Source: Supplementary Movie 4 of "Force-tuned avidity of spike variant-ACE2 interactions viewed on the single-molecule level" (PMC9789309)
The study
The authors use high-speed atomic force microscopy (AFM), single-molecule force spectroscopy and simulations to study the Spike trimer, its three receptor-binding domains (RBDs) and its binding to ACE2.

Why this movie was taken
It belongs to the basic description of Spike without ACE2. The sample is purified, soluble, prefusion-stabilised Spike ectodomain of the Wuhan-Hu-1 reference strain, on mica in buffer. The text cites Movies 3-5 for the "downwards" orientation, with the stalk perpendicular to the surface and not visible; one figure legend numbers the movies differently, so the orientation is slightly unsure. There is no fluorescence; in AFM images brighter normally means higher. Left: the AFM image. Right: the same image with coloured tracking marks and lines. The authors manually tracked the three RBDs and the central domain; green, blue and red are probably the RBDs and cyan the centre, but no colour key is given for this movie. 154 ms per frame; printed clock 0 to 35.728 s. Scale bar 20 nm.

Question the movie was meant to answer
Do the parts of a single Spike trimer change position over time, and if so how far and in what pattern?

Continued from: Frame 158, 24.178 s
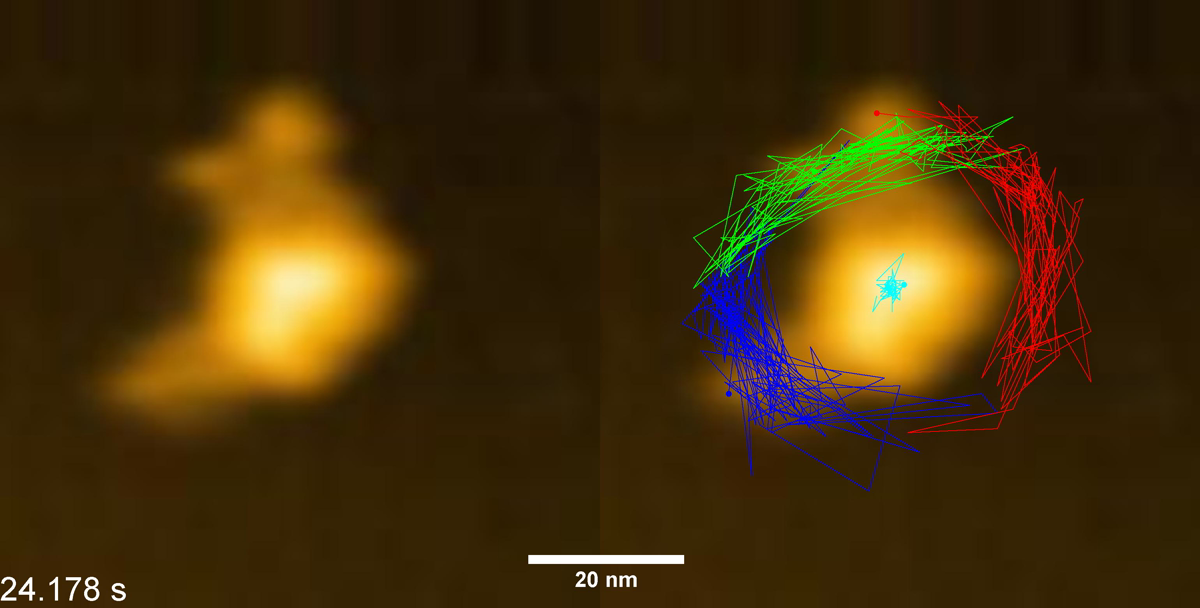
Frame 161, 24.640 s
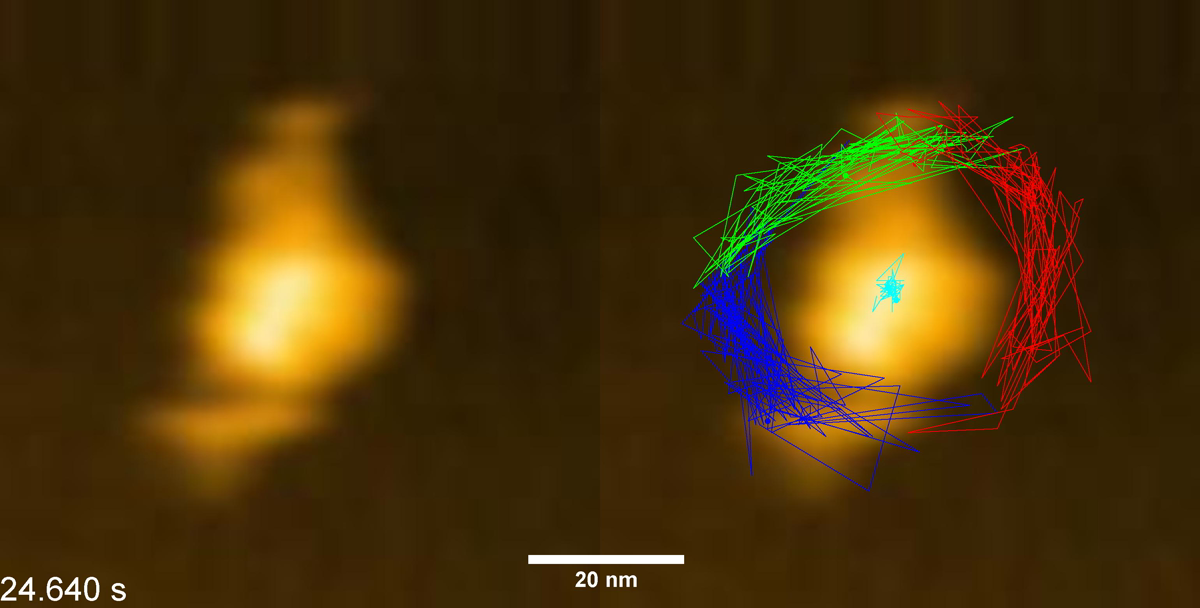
The Spike's third arm now flexes faster than one scan can follow, while its partners stay crowded on neighbouring flanks. It begins as one lobe joined to the core and thins by 24.332 s. At 24.486 s four projections fan over about 130° around the core, roughly 17–20 nm out, more than three RBDs can supply. One arm was probably caught at several angles, though an N-terminal domain could account for the extra one. By 24.640 s the third arm's lobe lies about 15° further under the core as a flat-edged bar with a faint tail, cut off by a dark gap, as expected if it jumped between scan lines.

The first and second arms merge into a broad shelf, separate partly, then stack as a column, so which is which is uncertain. The second arm's old sector stays bare throughout. The central mark holds within a nanometre or two, but the core's highest point shifts toward the third arm, perhaps a slight tilt or a domain folding onto the core. Tip nudging remains possible.

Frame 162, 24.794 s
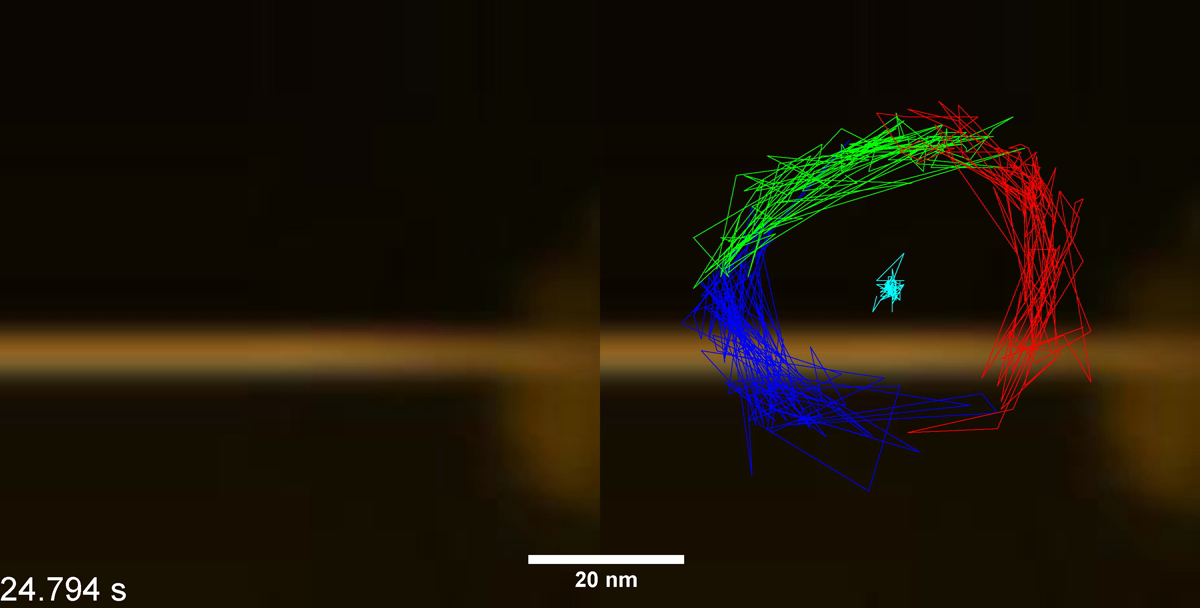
The Spike trimer disappears from its site within one frame, and flexing cannot explain this. Folded arms would still leave the tall central domain, yet core and arms are all absent. The clue is a band running the full width of the scan, far beyond the trimer's reach, so the tip or its feedback was probably disturbed. The scan may have jumped sideways or failed to register the molecule.

A dim, blurred object has appeared at the image edge, roughly 40 nm from the core's former position. It could be this trimer out of place, either because the scanned area shifted or because the tip pushed the protein across the mica, or it could be a neighbouring molecule. Detachment into the buffer is also possible.

The tracking lines remain around bare surface, so they say nothing about arm positions here. If the trimer reappears at its old site with the same layout, an imaging interruption is likeliest; a new position or orientation would favour displacement.

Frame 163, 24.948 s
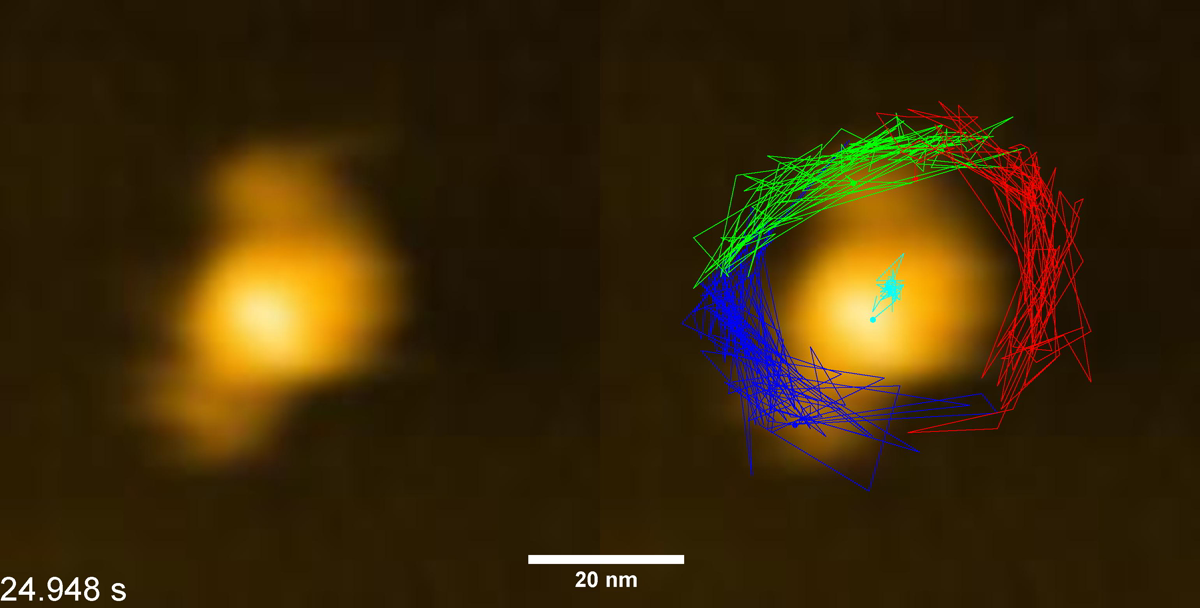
The Spike trimer is back at its site after one missing frame, so it neither detached into the buffer nor fell apart. It keeps much of its earlier layout: material is crowded on the first arm's side, a lobe lies on the third arm's side, and the second arm's old sector is bare. The object at the image edge is gone, so it was probably this trimer seen in a shifted scan. By the test I set, an interruption of imaging is likeliest, although a brief push by the tip and return is not excluded.

The core mark lies about 5 nm from its usual cluster, toward the third arm, and the core looks broader. The trimer may have tilted or slipped, as near 10.8 s, or the scan may not be fully realigned. Only two lobes stand out, each about 15–17 nm from the core and roughly 150° apart. The second arm is probably merged with the first or folded against the core, so its mark is uncertain.

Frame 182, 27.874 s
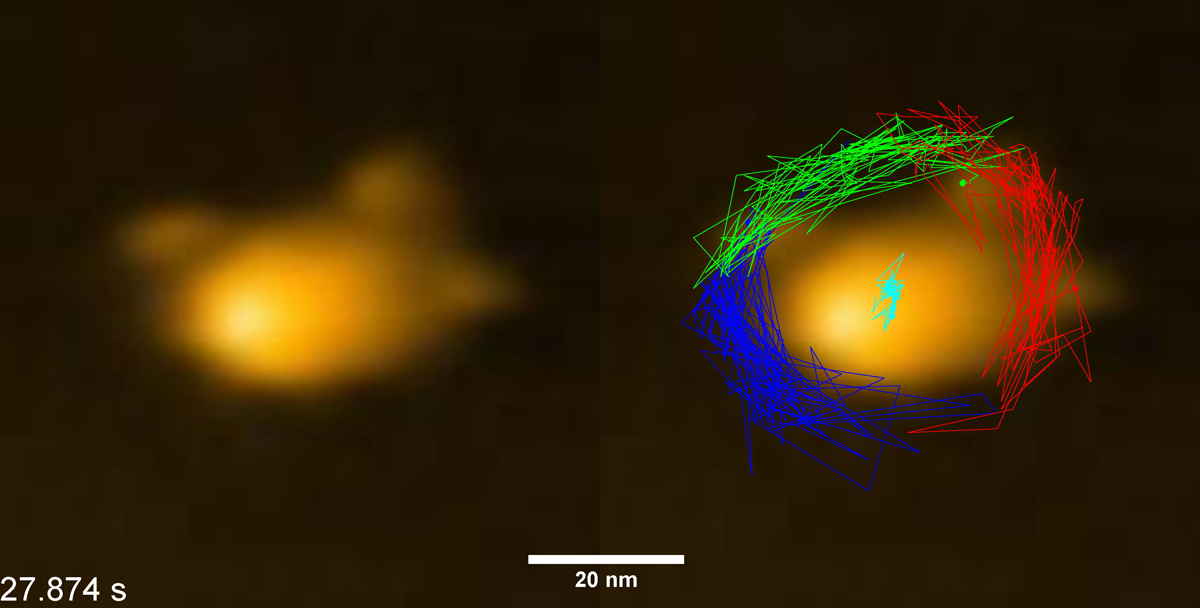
The Spike re-opens, and its crowded arms spread onto three flanks again, so the imaging interruption left its flexing intact. The third arm moves first, but not in one step. It swings about 60° from under the core to the flank beside the first arm's arc between 25.410 and 25.718 s, drops back under the core at 26.026 s, and is low or indistinct for two frames. From 26.488 s it stays on that flank, thinning at 26.950 s.

The other two separate at 26.488 s, stack together at 26.950 s, then part by 27.412 s. By 27.874 s the second arm is probably back in its old sector, about 24 nm out, with the first roughly 50° away. All three end shifted in the same sense, but at different times and with a reversal, which argues against simple rigid rotation. Identities remain uncertain after the stacking.

The core's peak wavers: it is near its usual place at 25.410 and 26.334 s and up to about 6 nm away between them. From 26.488 s it stays about 5 nm toward the third arm's side, and the core elongates. Wavering favours a tilting trimer or a domain folded onto the core over a fixed scan offset, although the displacements began after the interruption; tip nudging remains possible.

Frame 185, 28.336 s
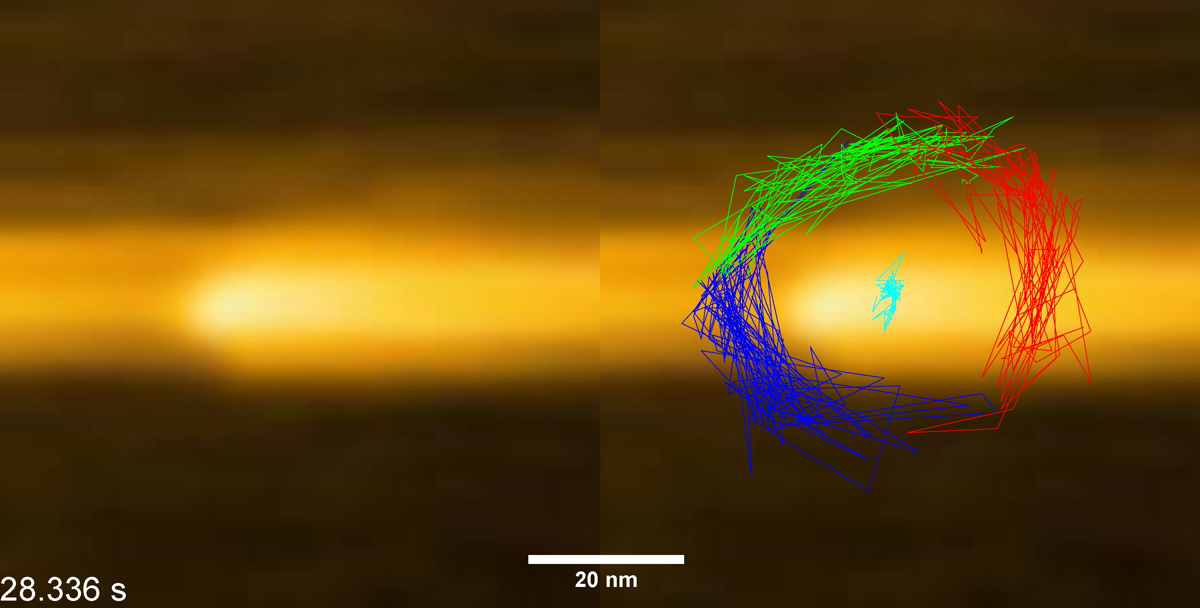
The Spike's third arm swings once more before the tip stops following the molecule. Between 27.874 and 28.028 s its lobe leaves the first arm's flank and turns about 75° to below the core, extending as a thin, frayed projection. By 28.182 s it has come back roughly halfway. The first arm keeps its place but becomes streaked, while the second arm blurs into a fringe.

That fringe then lengthens along the scan direction, and by 28.336 s the trimer's rows form one band across the whole scan. No protein domain could stretch that far. The tip probably failed to come back down after climbing the trimer, though a loose segment stuck to the tip could look similar. The core's leading edge is still near its earlier position, so the trimer probably remains anchored, unlike the vanished image at 24.794 s. Arm positions cannot be read now.

The core elongation I reported near 27.9 s may partly have been early trailing, and tip disturbance of the arms becomes more plausible.

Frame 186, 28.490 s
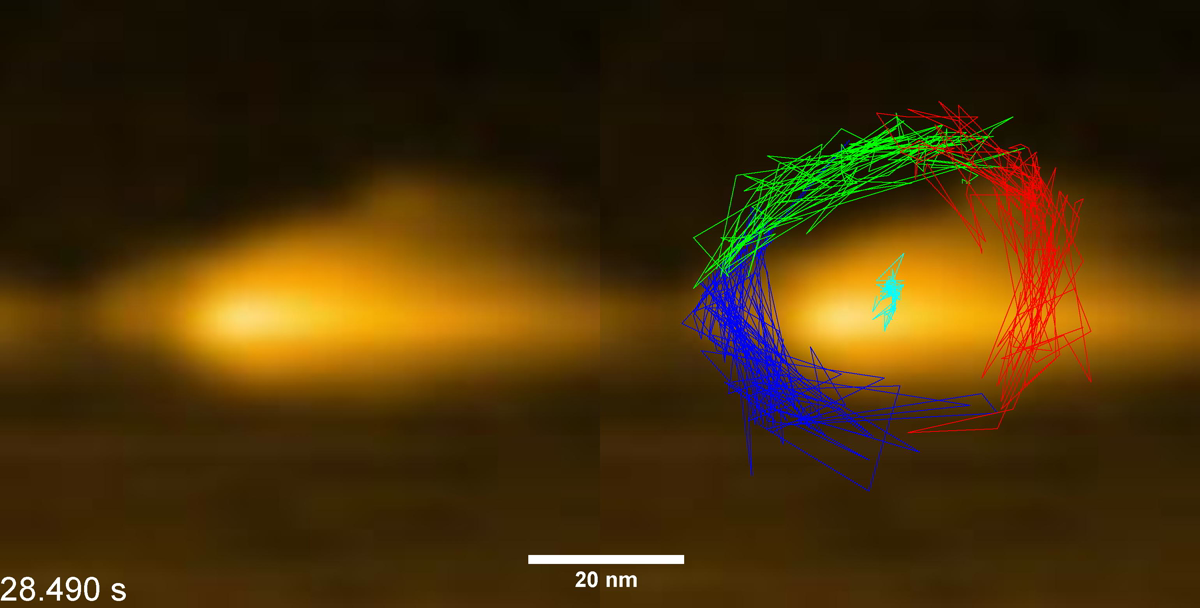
The Spike trimer is still at its site and partly readable again, so the full-width band was mainly a failure to follow its surface, not a collapse or stretching of the protein. The band has shrunk to a tapering tail along the scan direction, and the core's highest point has moved only about 1 nm since 28.336 s, supporting my view that the trimer stayed anchored. That point lies roughly 6 nm from the core's usual cluster, toward the third arm, but because the tail still distorts the core, a true tilt cannot be separated from incomplete tip recovery.

One low lobe emerges about 19 nm from the usual centre, where the first and second arms' ranges meet, so it could be either arm. A faint shoulder on the third arm's flank is probably that arm, low or moving during the scan. No arm movement can be measured across this step, and tip disturbance remains a serious alternative to thermal flexing here.

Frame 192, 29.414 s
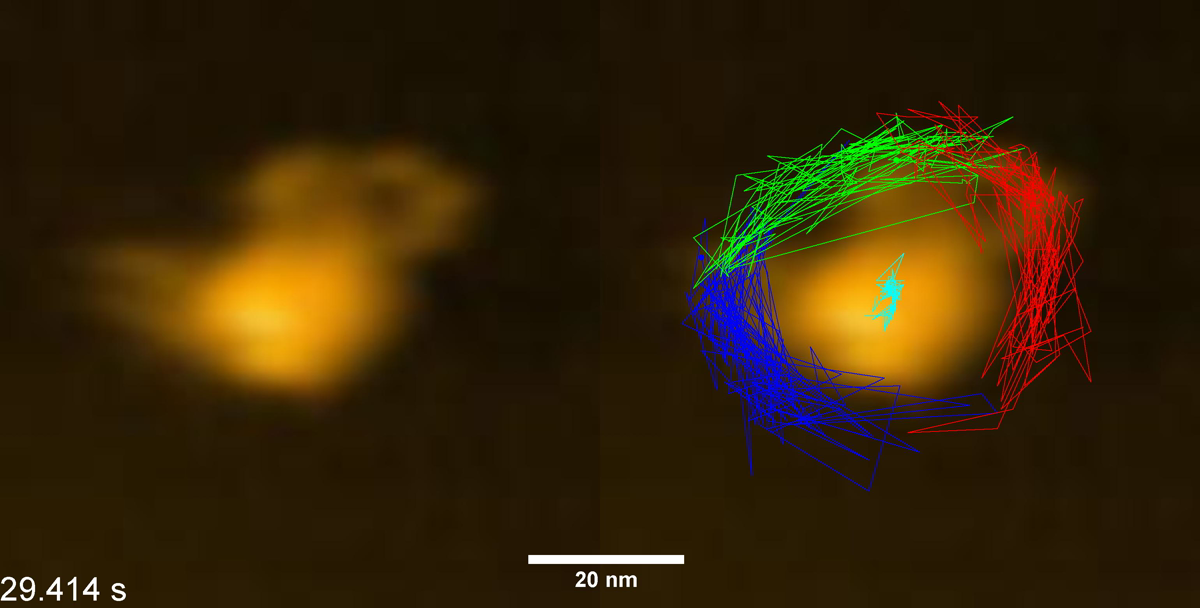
The Spike's arms re-emerge and flex as before, so the tip disturbance did not visibly damage the trimer. The third arm sweeps back and forth on its flank: between 28.798 and 28.952 s it turns about 50° toward the region under the core, then recovers about 30° by 29.106 s. It is frayed by 29.260 s, probably moving during the scans.

The first and second arms show only one clear lobe from 28.798 to 29.106 s, then two about 45° apart at 29.260 s. By 29.414 s these are joined by a thin arch around a gap, which suggests arm-to-arm contact, or one arm caught at intermediate angles. The first arm's mark leaps about 34 nm to the third arm's flank at 29.106 s and returns next frame; folding against the core or merging with its neighbour is as plausible as that jump.

The core's highest point stays about 5 nm toward the third arm after the tail clears, so a real tilt or folded domain now looks likelier than incomplete tip recovery.

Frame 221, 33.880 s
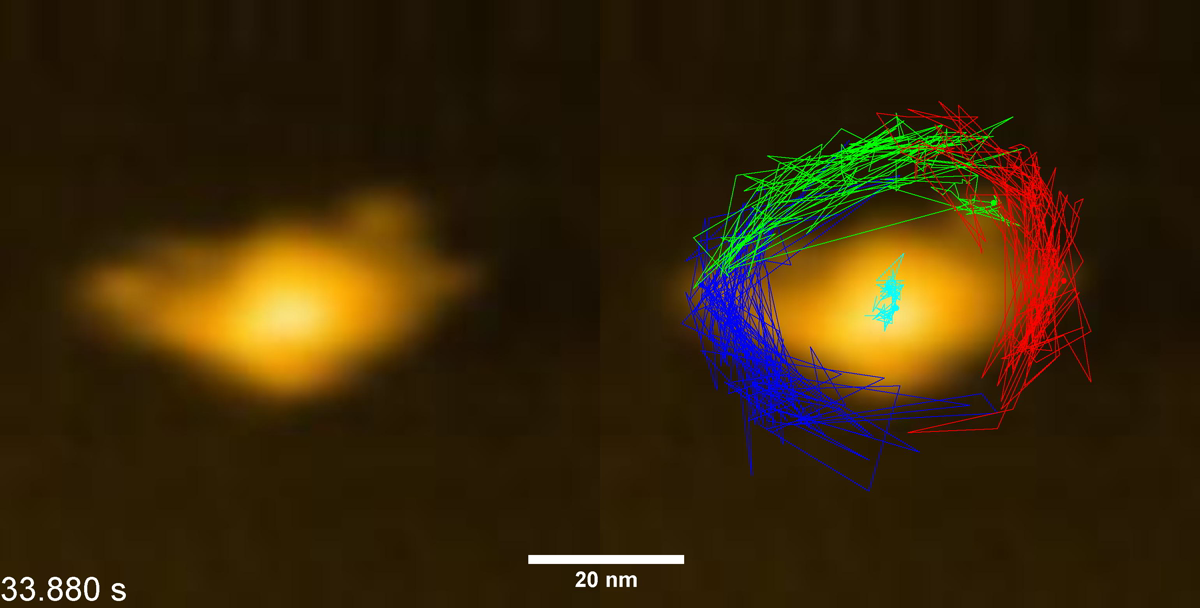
The Spike now confines one arm while the other two flex, again in an uneven arrangement. A lobe tracked as the first arm sits where the first and second arms' ranges meet, about 16–18 nm from the centre. It is there throughout from 30.184 to 33.880 s, wandering within a sector of about 40° rather than standing still, so this site may be another weak contact with mica or a neighbouring arm. The arch seen at 29.414 s has gone, and the identity of this lobe remains uncertain.

The second arm hops back and forth across roughly 40° several times, often from one frame to the next. The third thins, forks, broadens, then shows no distinct lobe at 33.110 s before re-extending to about 22 nm; folding inward or a missed scan would both fit. At 31.724 s a fourth projection stands in the first arm's old arc, perhaps the third arm caught twice or an N-terminal domain.

The core's peak wavers and comes partly back toward its usual position, favouring a reversible tilt. A streak beyond the second arm at 33.110 s keeps tip disturbance plausible.

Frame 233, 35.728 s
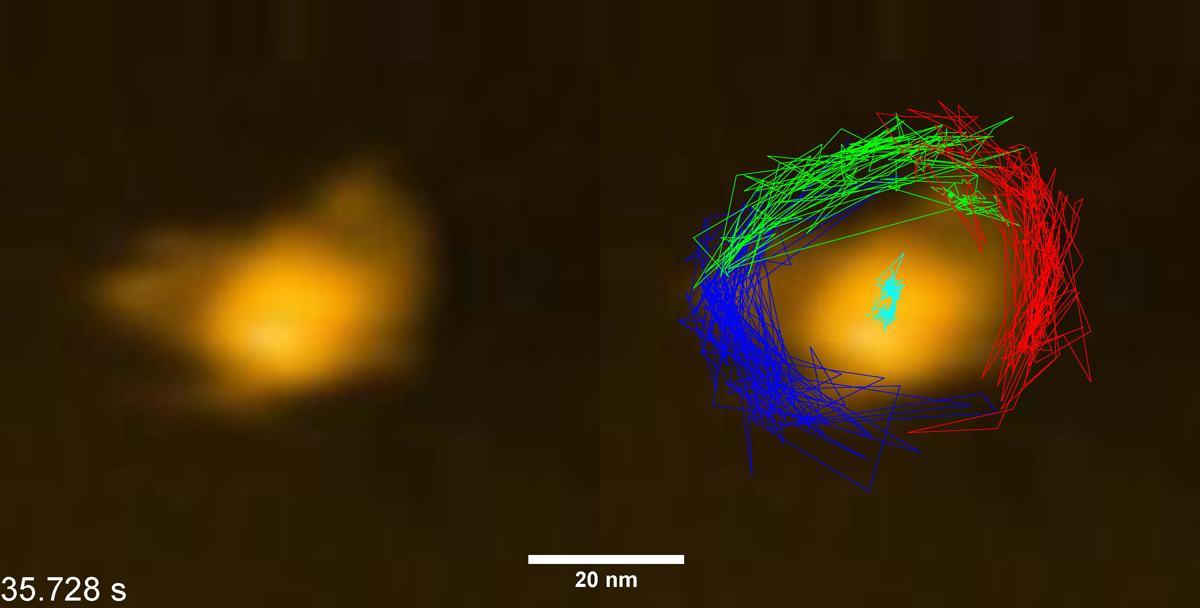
The Spike ends as it began, with arms flexing around a held core, so 35 s of imaging has not driven it into a fixed or collapsed state. The lobe tracked as the first arm keeps to its site about 17 nm out, extending its confinement past 5 s, the longest in the movie, so weak contacts can hold an arm for seconds. The second arm stands beside it at 34.188 and 34.804 s, then is probably the shoulder about 60° away at 35.112 s.

The third forks at 34.496 s and thins to a streak by 35.112 s. At 35.420 s five projections surround the core, one in the first arm's old arc: arms caught more than once per scan, or N-terminal domains. The core's peak ends about 5 nm from its original place, now on the side under the core, and stays displaced by at least 1–2 nm throughout. It moves between frames, as a tilting trimer would, but a small lasting offset of the scan or a changed tip could contribute.

Overall, the tracks form a ring of three broad, overlapping sectors around a cluster about 10 nm long: large, reversible motion, confined by the hinges, with almost no correlation between the arms' frame-to-frame turns. Identities and tip nudging limit finer claims.

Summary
A single prefusion Spike trimer, without ACE2, behaves as a fairly steady core carrying three mobile arms, probably RBDs with neighbouring S1 material on flexible hinges. At 0 s the arms are already splayed 17–27 nm from the centre, without threefold symmetry. Two swing in opposite senses by 0.462 s and return by 0.770 s; by 4.004 s all three are moving. The arms then alternate fast jumps with pauses: the second arm rests from about 6.6 to 7.5 s, and two lobes stand side by side from about 12.3 to 17 s. Near 22.0–22.5 s the third arm probably swings under the core and back; by 24.2 s two arms crowd one side, and by 27.874 s lobes again occupy three flanks. The core shifts for one frame at 10.78 s, and stays displaced by a few nanometres, wavering, from about 26.5 s. The trimer's image is lost at 24.794 s and smeared at 28.336 s, but flexing resumes. A lobe tracked as the first arm then keeps within one sector from about 30.2 s to the end. The movement is probably thermal, with mica and tip influences.

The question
Yes: parts of one Spike trimer change position. The movie shows this clearly, but answers how far and in what pattern only partly. Comparing 0.000, 0.462 and 0.770 s shows arms moving independently and reversibly. Tracked steps are typically 5–7 nm per frame, with apparent single-frame jumps of 25–29 nm. By 35.728 s the tracks form three broad, overlapping sectors in a ring about 50 nm across, while the central marks stay within a cluster about 10 nm long. The arms lie about 20 nm out on average, as in later high-speed AFM of the same Spike, which contrasts this with about 5 nm in cryo-EM structures and suggests that surface contact lets RBDs extend [PMC13528683]. The pattern is confined, jumpy and apparently uncoordinated. Arm identities become uncertain when lobes merge, motion can outpace a 154 ms scan, and the tip may contribute. RBD up/down state and ACE2 accessibility cannot be read from these frames.

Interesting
1. Arms pause at certain sites for about one to five seconds (6.6–7.5, 12.3–17, 30.2–35.7 s), still wandering a little. Weak arm–arm or mica contacts could hold them. I am fairly sure of the pauses, unsure of the cause. Compare dwell times across many trimers, surfaces, salt concentrations and tip forces.

2. More than three projections sometimes surround the core (four at 24.486 s, five at 35.420 s). One arm may be caught several times per scan, or N-terminal domains may also extend. I am confident they appear, but not of their identity. Faster scanning and Fab fragments against the N-terminal domain or RBD could separate these.

3. The core's highest point is displaced by about 2–6 nm from 26.5 s onward, wavering between frames (27.874, 35.728 s). The trimer could be tilting on its hidden stalk, which has hinges on virions [PMC7665311], or a domain may fold onto the core; because this follows the lost scan at 24.794 s, a changed tip or scan offset is also possible. I am moderately sure of the shift, less of a tilt. Compare stalk-anchored or stalk-truncated Spike at several tip forces, and simulate the AFM images.

